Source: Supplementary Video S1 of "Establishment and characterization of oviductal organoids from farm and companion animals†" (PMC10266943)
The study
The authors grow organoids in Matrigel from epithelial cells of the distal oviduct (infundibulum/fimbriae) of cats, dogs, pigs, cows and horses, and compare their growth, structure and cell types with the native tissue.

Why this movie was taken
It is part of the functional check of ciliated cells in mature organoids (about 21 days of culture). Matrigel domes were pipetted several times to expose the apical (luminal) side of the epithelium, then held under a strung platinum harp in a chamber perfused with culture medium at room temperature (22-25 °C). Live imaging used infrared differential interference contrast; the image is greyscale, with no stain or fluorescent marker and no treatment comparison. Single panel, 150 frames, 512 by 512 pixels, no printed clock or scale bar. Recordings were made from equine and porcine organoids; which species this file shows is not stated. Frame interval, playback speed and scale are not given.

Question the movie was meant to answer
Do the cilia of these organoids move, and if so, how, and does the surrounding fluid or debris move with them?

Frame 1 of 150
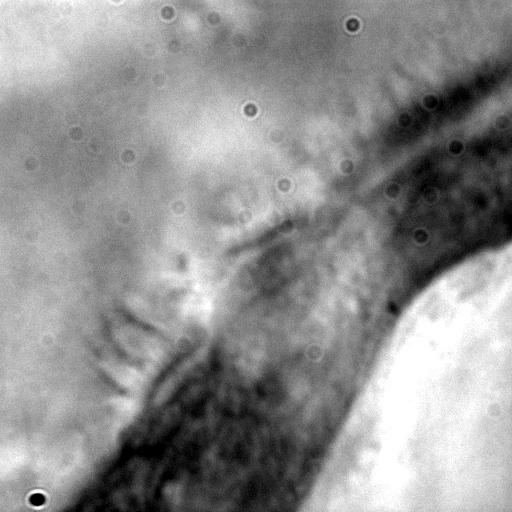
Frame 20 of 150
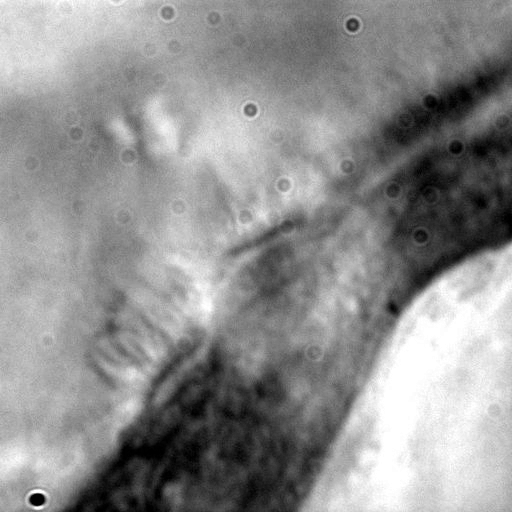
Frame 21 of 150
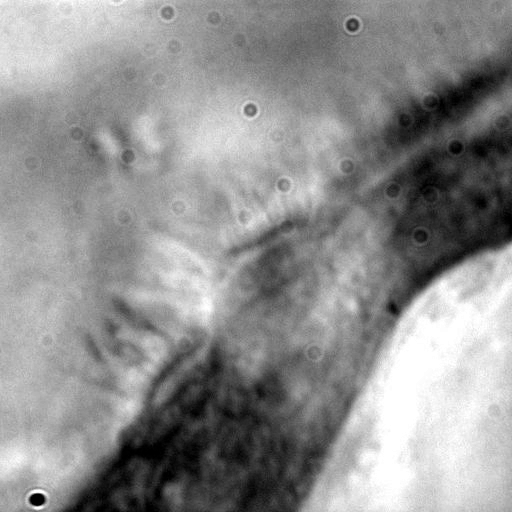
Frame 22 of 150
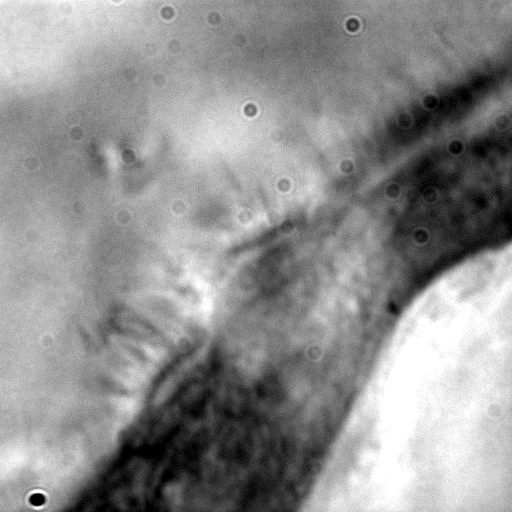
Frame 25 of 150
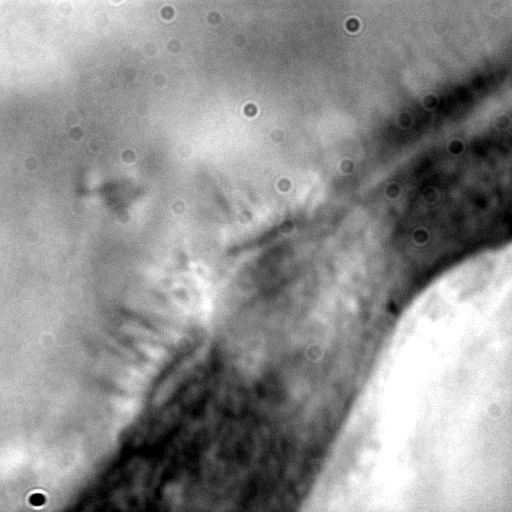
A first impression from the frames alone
Adjacent ciliated groups keep different sampled rhythms throughout, with no lasting phase lock. Seen: the tuft nearly repeats every second frame and the notch base about every three, while the middle stretch and the dark patch beside it take about three to four. Postures that match between groups in some frames fail to match a few frames later. Inference: because all groups are sampled by the same frames, one shared frequency with similar waveforms should not give these rhythms. Hydrodynamic coupling therefore seems too weak to entrain neighbours. This may reflect intrinsic cell differences, room temperature, immature culture or misaligned beat planes.

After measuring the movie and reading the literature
Some neighbouring oviduct cilia patches differ in rhythm
In one oviduct organoid movie, cilia patches wave at different rates, clearly and throughout at two of six borders between neighbours, as was already known for patches of cilia in the living mouse oviduct.

What cannot be tested comes first: the file has no frame interval, no cell border marker, no perturbation and no companion movie. True rates, single-cell identity and coupling strength are therefore out of reach.

What is seen is a patchwork of rhythms along one organoid edge. Fourier maps show contiguous stretches peaking at about 0.467 (tuft), 0.375 (strip beside it), 0.25 (notch), 0.26 (dark patch), 0.31 (middle) and 0.48-0.50 (right) cycles per frame. The first reader's periods were roughly right, except that the notch is nearer four frames. 'Throughout' is too strong: among six neighbouring borders, the rhythm differs in all nine windows at two, tuft/strip and middle/right, in four to six windows at three, and in none between lower tuft and tuft. I drew the borders after seeing the map, and the middle and right stretches have a gap between them.

With one common passband, coherence exceeded a time-shifted null in 1 of 21 pairs, about the number expected by chance, although that one pair, strip and notch, is adjacent. The same test found locking between halves of five of seven stretches; lower tuft and right failed, so their lack of locking to others is uninformative. The firm case is one border: tuft and strip are each locked inside and not to each other.

A common beat seen as harmonics was the main rival, because twice 0.312 folds to 0.376 and twice 0.266 to 0.468. Locking at ratios up to four stayed at or below 0.32, apart from lower tuft/tuft at 1:1. Harmonics planted in real residuals were recovered well from strip and middle (0.80-0.99) but poorly from dark patch and notch (0.14-0.49), so phase alone tests those two weakly. Their frequency wander beside a steady tuft speaks against it, as does the lack of half-frequency power in the tuft.

The best reading is different, wandering beat frequencies between cells or small groups. Weak hydrodynamic coupling, temperature and immaturity remain inference.

The paper calls the beating synchronous. Its graphical abstract names beat frequency as a readout, but no figure or supplement plots it. The biology is known: neighbouring areas of mouse oviduct beat at distinct frequencies, and zebrafish cilia lock only locally. This is one more example, in an organoid, and a caution about the word synchronous.

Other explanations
1) One common beat seen as harmonics or cilia crossing a pixel twice (about 8%). For: 2 x 0.312 folds to 0.376 and 2 x 0.266 folds to 0.468. Against: over 21 pairs, best n:m locking up to order 4 is at most 0.32, except lower tuft/tuft at 1:1 (0.47). Sensitivity with harmonics embedded in real residuals: 0.80-0.92 when the fundamental is the middle stretch and 0.97-0.99 when it is the strip, so those cases are excluded; but only 0.14-0.49 from the dark patch and 0.34-0.44 from the notch, so phase alone tests those weakly. For these the wander argues against it: dark patch spans 0.19-0.34 and notch 0.24-0.33 while the tuft stays within 0.455-0.492. Tuft has no excess at its half frequencies (0.075, 0.082 of peak vs 0.083-0.099 reference).
2) Irregular timing (about 2% as a cause): would shift all stretches together; ridge correlations are -0.34 to 0.25. Aliasing cannot split one frequency, but hides true rates.
3) Overlapping cells at different depths or focal-plane crossing (about 35% as a contributor, most likely in lower tuft, notch, dark patch): still different frequencies, but not necessarily next-door neighbours.
4) Debris or bath flow (under 5%): debris passes in frames 1-34, tuft/strip differ in all windows.

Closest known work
Nearest, opened in passages: PMC4538602, mouse oviduct in vivo: cilia are organised in patches of different sizes and neighbouring areas beat at distinct frequencies, citing Shi et al. 2011 for the same in vitro (not opened). Same phenomenon and organ; differs in species, native tissue, OCT map, no phase test in passages read. What is left as new: the same patchiness seen in one equine or porcine oviduct organoid field, plus a phase test at few borders. Also opened in passages: PMC9940908, zebrafish nose and brain, frequency patches with local coherence that grows with viscosity; PMC11870595, mouse ventricle, domains of coordinated motion and varying beat frequency; PMC2887877, mouse fallopian tube, non-adjacent cells; PMC9230449, equine oviduct organoids, no beat analysis in passages read; PMC9680496, review. Abstract only: PMC4113993, Volvox cells with distinct frequencies synchronise when close.

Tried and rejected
'Different throughout at every border': rejected, 2 of 6. Earlier 1:1 PLV between zones with different passbands is biased low and is replaced by the common-band test. My first statement that the notch is not internally locked (0.30) depended on that narrow band; with the common band it is locked above null (0.61 vs 0.48), and dark patch too. Lower tuft and right are not shown to be locked internally. A check phase drift counts are approximate: the tuft trace has a slip block near frames 88-114. A check's simulated harmonics used arbitrary noise; redone in real residuals, which lowered sensitivity for notch and dark patch. Map threshold in a check does not exclude background by peak height (95th percentile 10), so that map rests on power and contiguity. Zone limits were drawn after seeing the map, which favours finding differences.

